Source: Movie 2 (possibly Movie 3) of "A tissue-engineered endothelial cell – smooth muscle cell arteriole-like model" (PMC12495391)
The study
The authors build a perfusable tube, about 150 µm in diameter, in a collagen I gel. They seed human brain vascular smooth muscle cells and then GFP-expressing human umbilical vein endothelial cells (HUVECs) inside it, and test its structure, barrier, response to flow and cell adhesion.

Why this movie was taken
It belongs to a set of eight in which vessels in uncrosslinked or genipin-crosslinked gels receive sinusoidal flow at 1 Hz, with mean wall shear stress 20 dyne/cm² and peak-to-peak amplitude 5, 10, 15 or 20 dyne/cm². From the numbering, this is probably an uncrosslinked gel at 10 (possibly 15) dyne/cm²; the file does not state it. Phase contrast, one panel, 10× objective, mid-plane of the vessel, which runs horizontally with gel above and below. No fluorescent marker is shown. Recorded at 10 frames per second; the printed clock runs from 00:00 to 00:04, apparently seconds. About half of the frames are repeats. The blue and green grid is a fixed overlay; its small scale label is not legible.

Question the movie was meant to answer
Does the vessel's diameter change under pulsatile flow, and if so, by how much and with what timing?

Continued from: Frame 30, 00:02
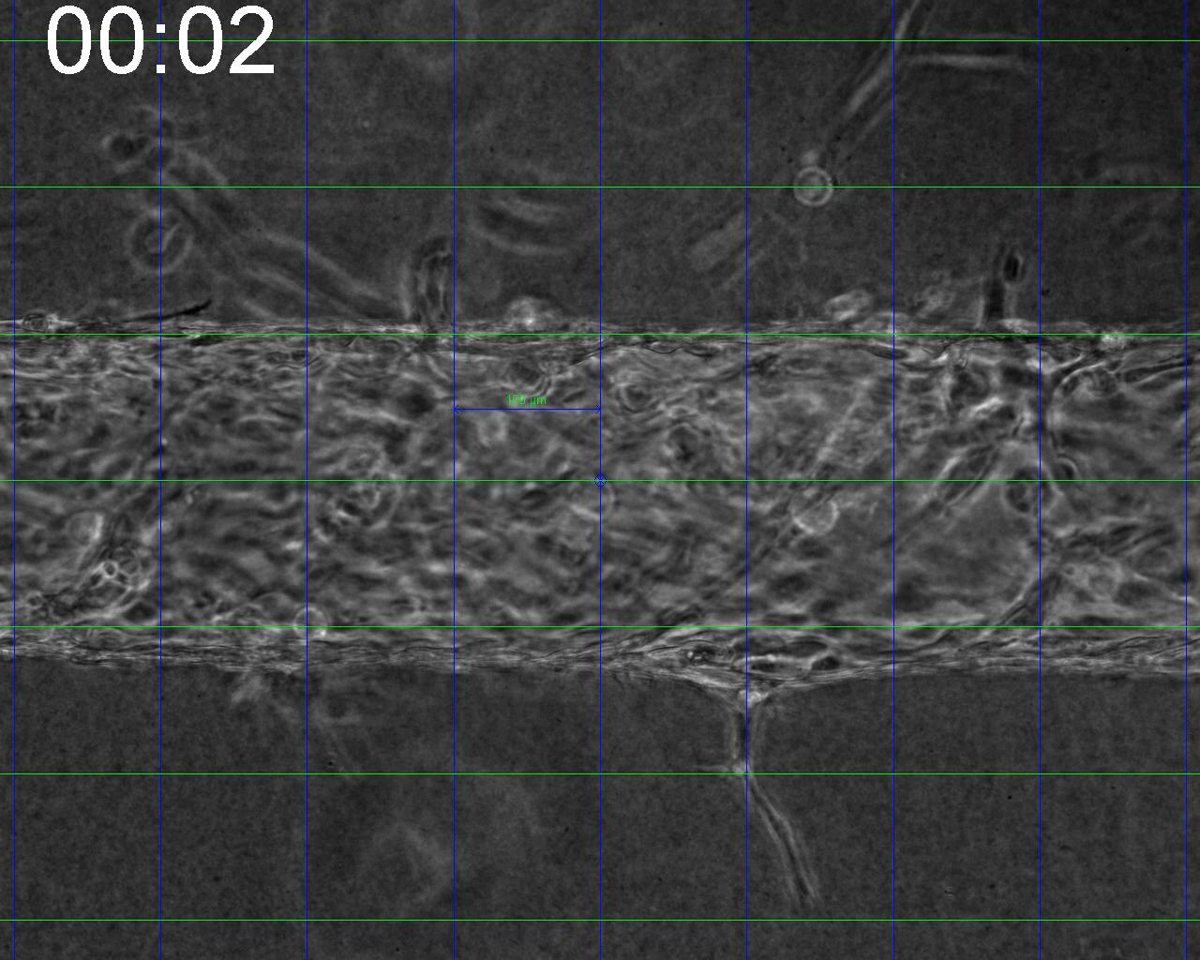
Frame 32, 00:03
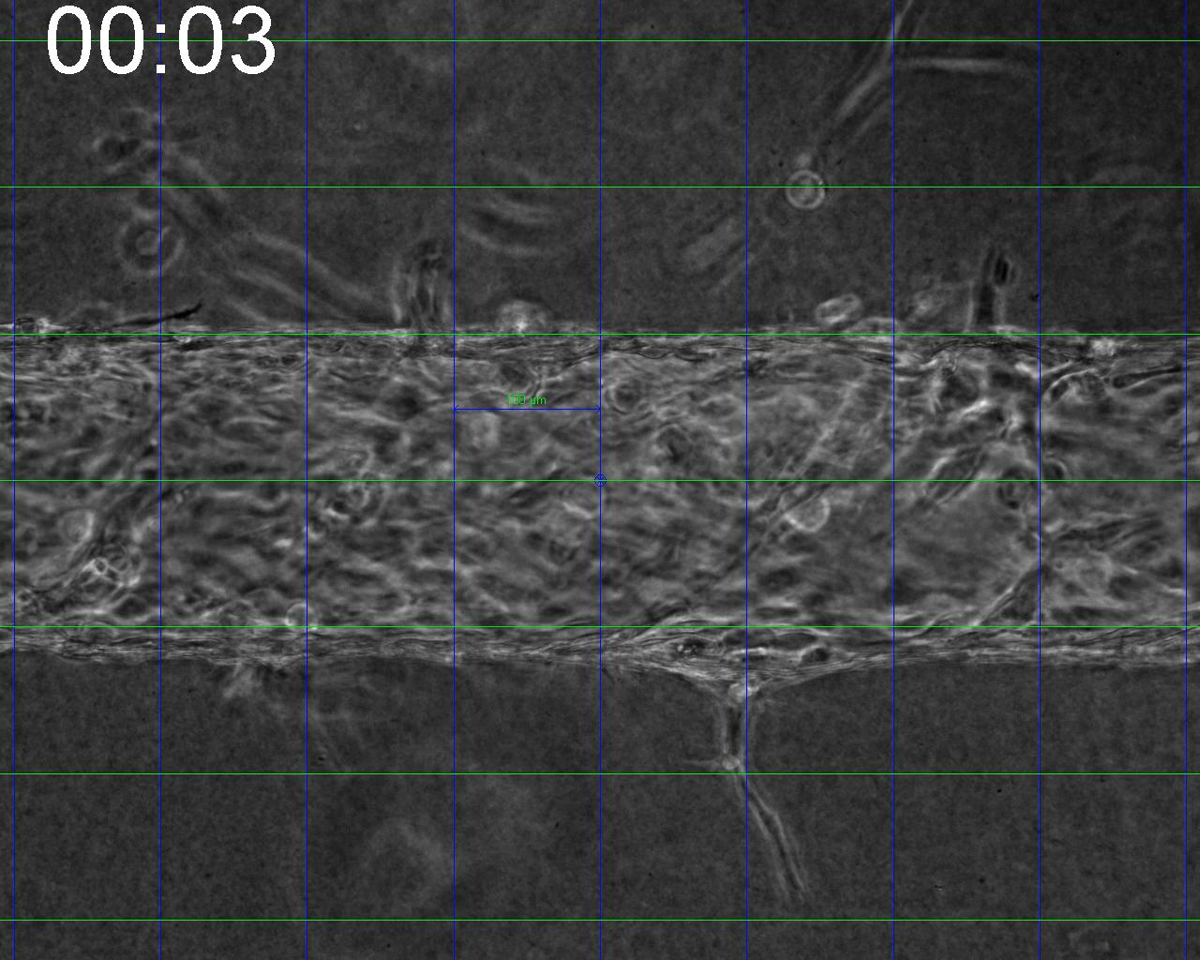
The arteriole is nearing the end of its third recoil as the clock turns to 00:03. Both walls move inward and the tube narrows by roughly 4%, with slightly more of the movement early in the interval than late. Luminal pressure is probably approaching its trough, leaving less stored strain in wall and collagen to release. The three recoil steps now total about 13–14%, cancelling nearly all of the third distension. Three successive recoveries near clock changes support passive, largely elastic behaviour locked to the 1 Hz drive, although any lag behind flow remains unmeasured.

The lower wall still moves well over one and a half times as far as the upper, so the asymmetry narrows in recoil but persists to the trough, as it did in the second beat. The tent stays pronounced because its base and the branching process lag the neighbouring wall.

Vessel and gel cells continue sliding back along the axis, also more slowly late in the interval, and no turnaround is visible yet.

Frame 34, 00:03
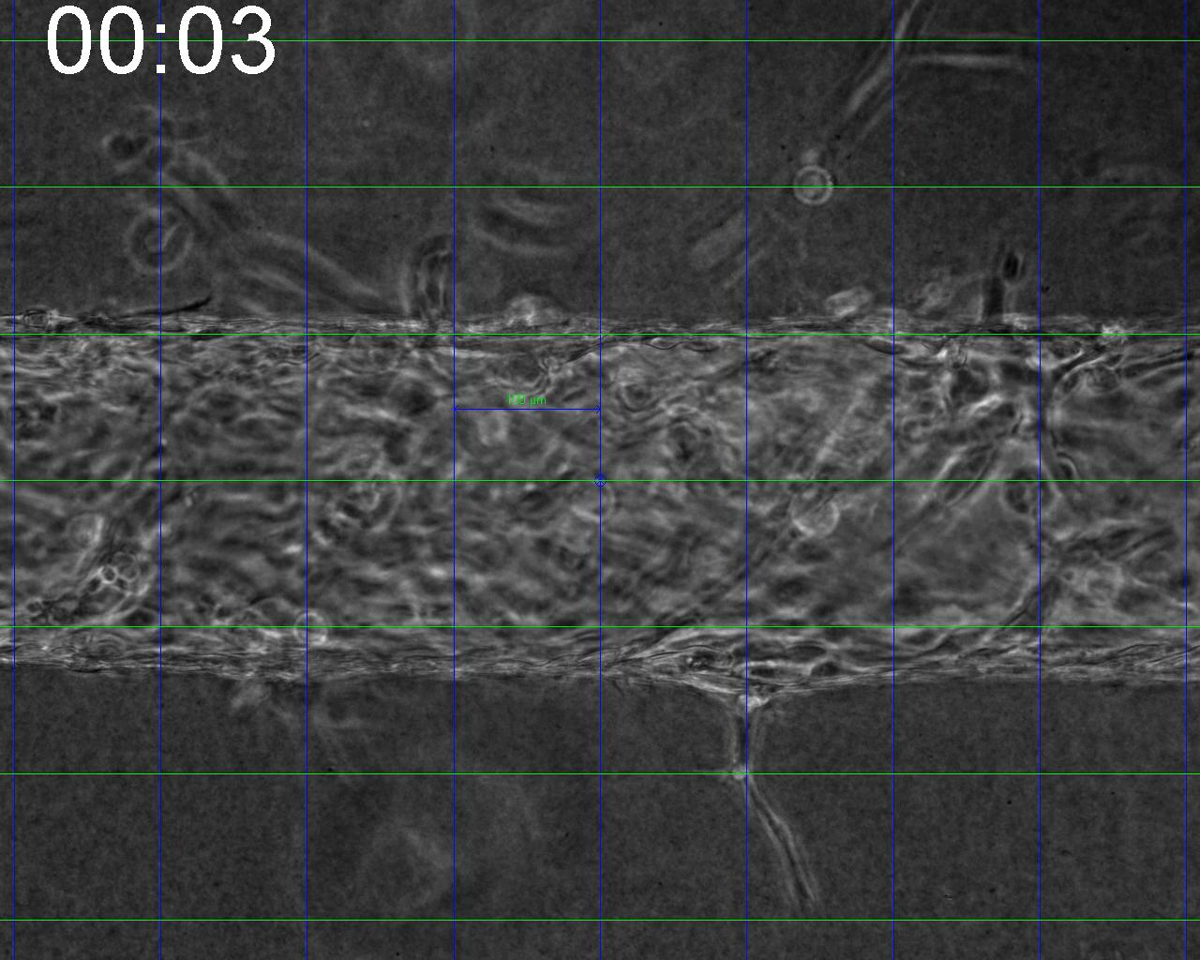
The arteriole has turned from its third trough into a fourth distension. The walls move little at first, then spread quickly, widening the tube by about 8%, probably as rising luminal pressure again loads wall and collagen elastically. With no further narrowing seen, the previous frame lay close to the minimum. The turn again follows shortly after a clock change, consistent with a 1 Hz drive, though lag behind flow remains unmeasured.

The lower wall moves nearly twice as far as the upper, as in earlier fillings. Gel cells above move outward about half as far as their wall. The lower branching process also lags the neighbouring wall, moving less at its tip than at its base, and the tent flattens again through tethering.

Vessel, gel cells and the rounded cell within the tube's outline slide forward along the axis by broadly similar amounts, so bulk translation again dominates. Cell contacts look unchanged, and active relaxation is not needed.

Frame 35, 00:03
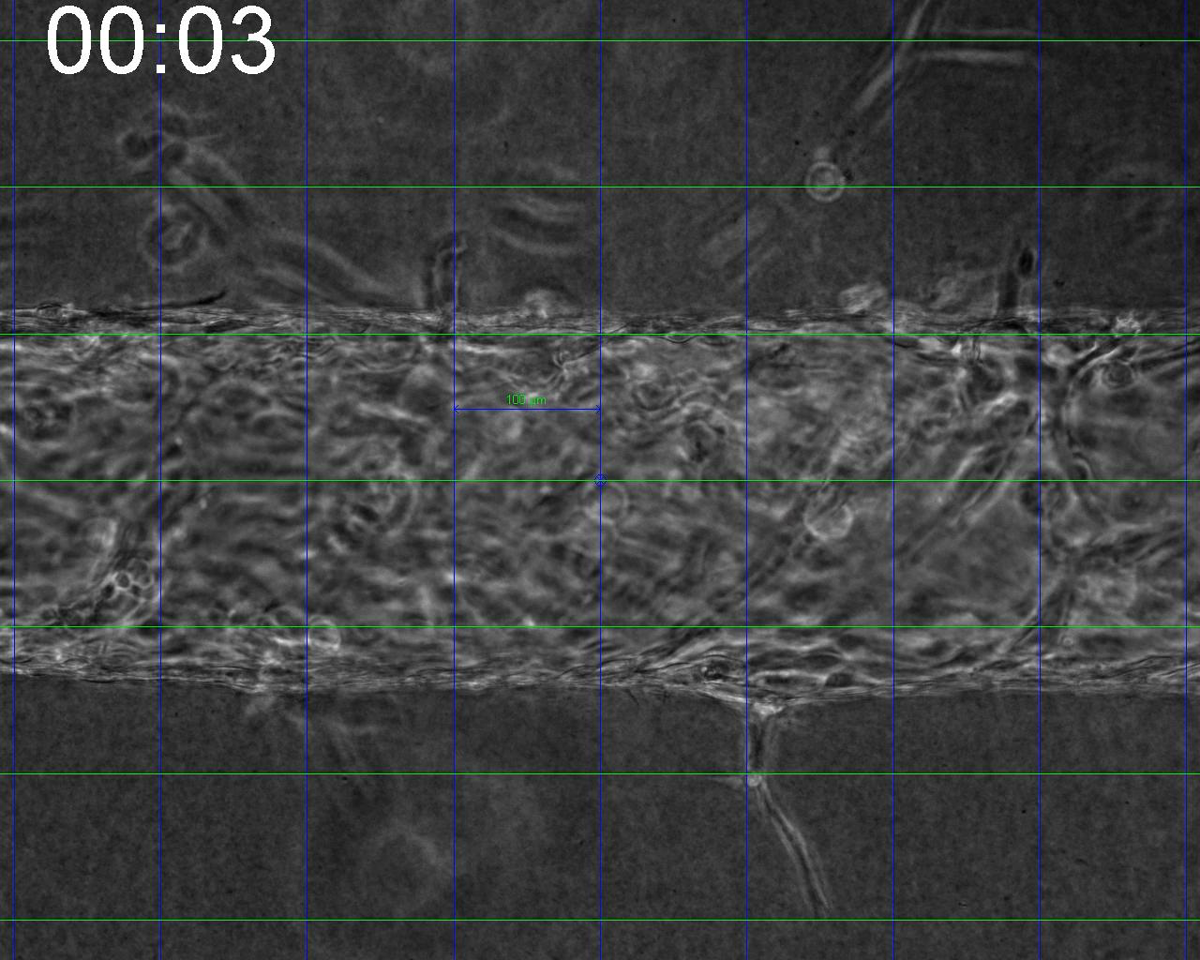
The arteriole keeps filling on its fourth beat at close to its full rate. Both walls move outward and the tube widens by about 5% in a tenth of a second, similar to the fast part of the previous step, so luminal pressure was probably still rising steeply for most of this interval. The fourth distension now totals about 13%, within the range of earlier beats, so wall and collagen still show no obvious softening, stiffening or progressive dilation. Recoil has not begun, so this may not be the peak.

The lower wall moves more than twice as far as the upper. Cells in the gel above move outward by roughly half to three-quarters of their wall's movement, so strain again fades into the collagen.

Vessel, gel cells and the rounded cell within the tube's outline slide forward together, farther than either wall moves outward. The same pattern appeared late in the second and third fillings, so the axial slide may peak slightly later than diameter, perhaps because flow drag or viscous gel movement contributes; this interval alone cannot establish that lag.

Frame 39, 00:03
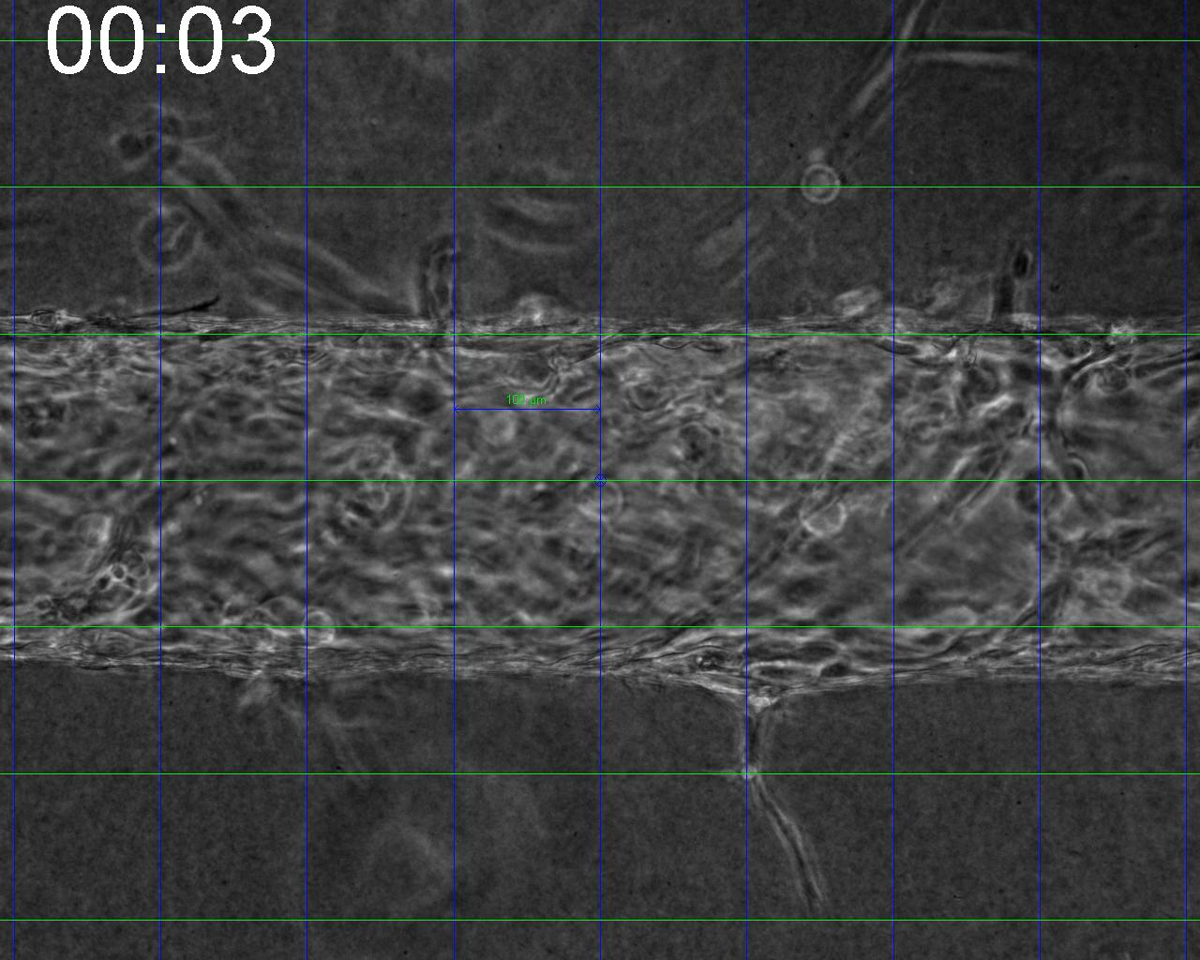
The arteriole has passed its fourth peak and begun to recoil, ending the interval about 5% narrower. The walls first gain about 1% more, then move inward, fastest late. Luminal pressure is probably turning over slowly before its fall lets the wall and collagen spring back. The previous frame was therefore just short of the peak, and this distension reached about 14%.

Near that peak, vessel and gel cells slide forward by about another quarter of their axial excursion while the tube hardly widens, then reverse. This supports the suggestion that the axial slide peaks slightly after diameter, although drag and viscous gel movement cannot be separated here.

The lower wall retracts more than twice as far as the upper, as in the early third recoil, so the asymmetry recurs. Upper-wall and luminal cells toward one end end up a little farther back than those beyond the tent, so a slight axial strain or a small difference in timing along the tube is possible. The rounded cell follows its neighbours, and contacts look unchanged; active contraction is not needed.

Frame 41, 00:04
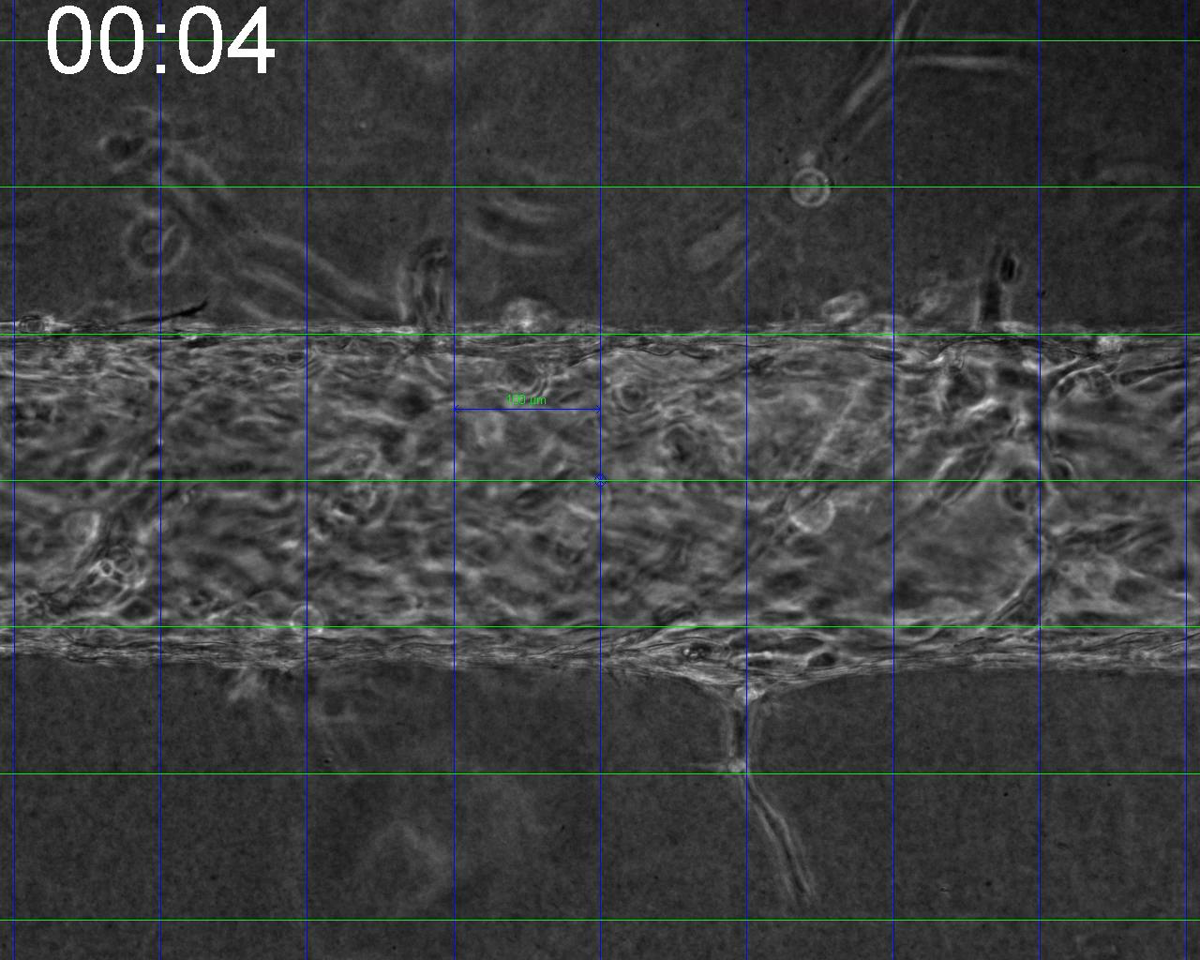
The arteriole continues its fourth recoil as the clock turns to 00:04. Both walls move inward and the tube narrows by another 5%, probably because luminal pressure is still falling and the stretched wall and collagen are giving back stored strain. The two recoil steps now undo more than four-fifths of the fourth distension, leaving perhaps 1–2% before the trough. Near-complete recovery close to each clock change still fits a 1 Hz drive, but full return on this beat is not yet shown.

The lower wall again travels nearly twice as far as the upper. Cells in the gel above follow their wall by about half to two-thirds of its movement, and the lower branching process also lags its neighbouring wall, so strain fades into the gel on both sides.

Vessel and gel cells slide back along the axis by broadly similar amounts, the rounded cell with them, with only slight slowing. The cells keep their contacts, and passive elasticity accounts for this recoil without active contraction.

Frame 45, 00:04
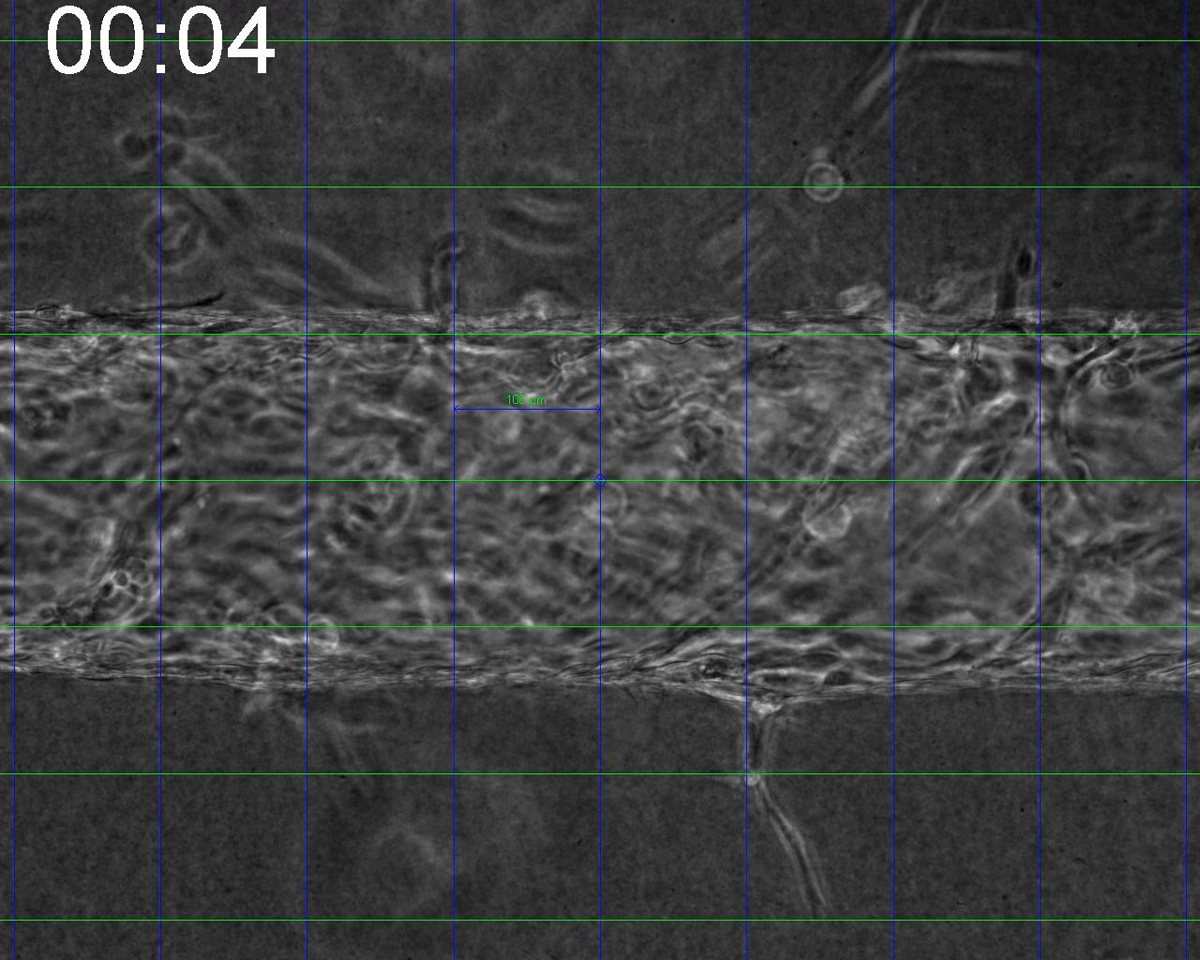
The arteriole completes its fourth recoil and begins a fifth distension. It narrows by only about 1% more, turns, and then both walls spread rapidly, widening the tube by roughly 11%, probably as rising luminal pressure again loads the wall and collagen elastically. Five fillings, each starting near a clock change, support passive pulsation at about 1 Hz, though this one may not have peaked.

The lower wall moves about twice as far as the upper, as in every earlier filling. Cells in the gel above follow their wall only about a third to a half of the way, and the lower branching process moves less at its tip than at its base, so strain fades into the collagen.

Vessel and gel cells slide back a little farther, then forward together. As the tube first begins to widen, the axial slide is still at its rearmost point, so it turns slightly after diameter here as it seems to near the peak. The delay is well under a tenth of a second.

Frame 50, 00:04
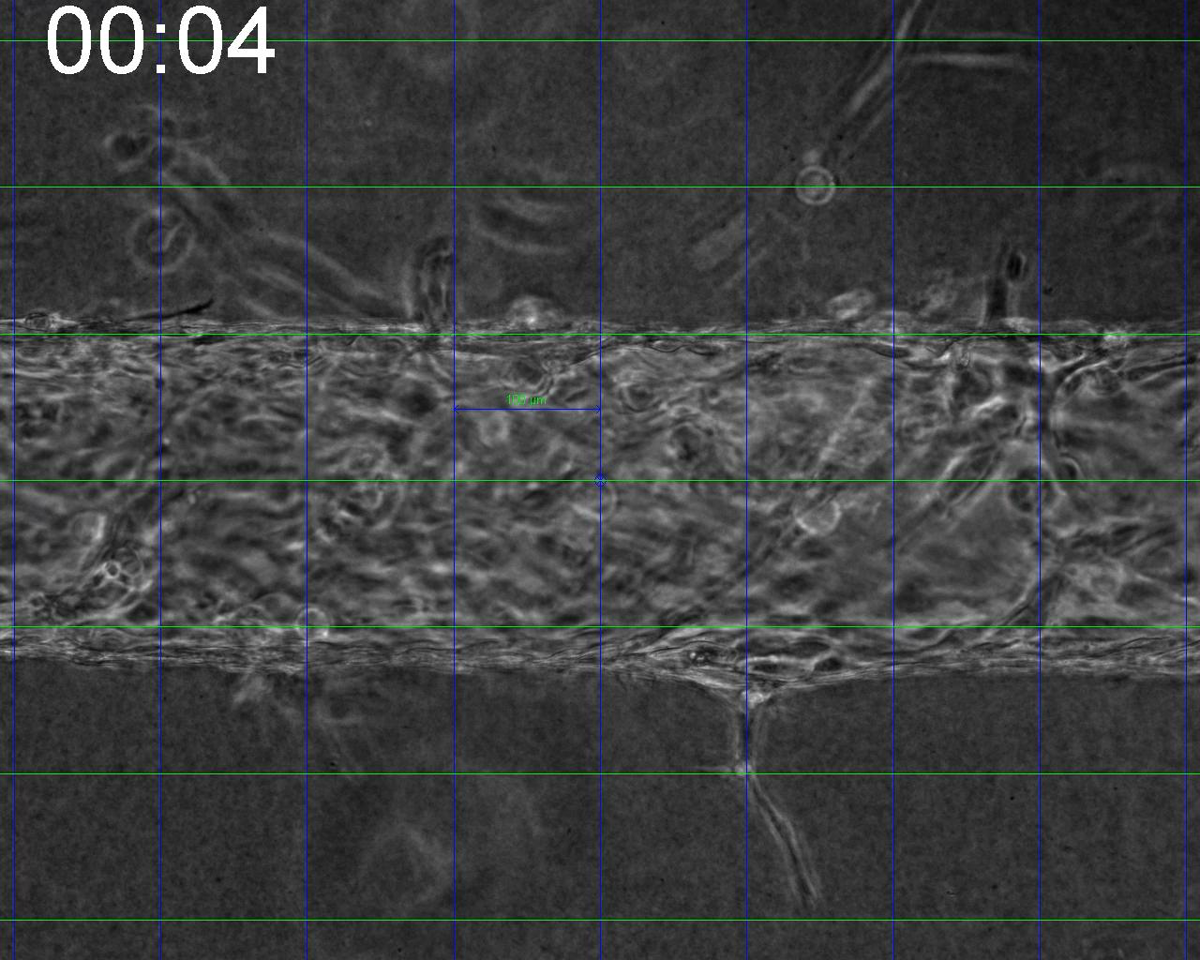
The arteriole passes its fifth peak and begins to recoil, ending about 7% narrower. The walls first gain a further 1–2%, then both move inward, fastest late in the interval, probably because luminal pressure turns over slowly before its fall unloads wall and collagen. The fifth distension therefore reached about 13%. Repeated excursions of roughly 13–16% favour passive, largely elastic pulsation near 1 Hz with no progressive dilation, but without a pressure trace its lag behind flow remains unknown.

The lower wall travels more than twice as far as the upper. Cells in the gel above follow by roughly half their wall's movement or less, and the lower branching process also moves less than its neighbouring wall, so the collagen deforms with each beat.

Vessel and gel cells slide forward by about another quarter of their axial excursion, and hold there while the tube is already narrowing, before reversing. As at the fourth peak, the slide thus peaks slightly after diameter, by less than a tenth of a second. The return is broadly similar across the field, giving no clear sign of axial strain.

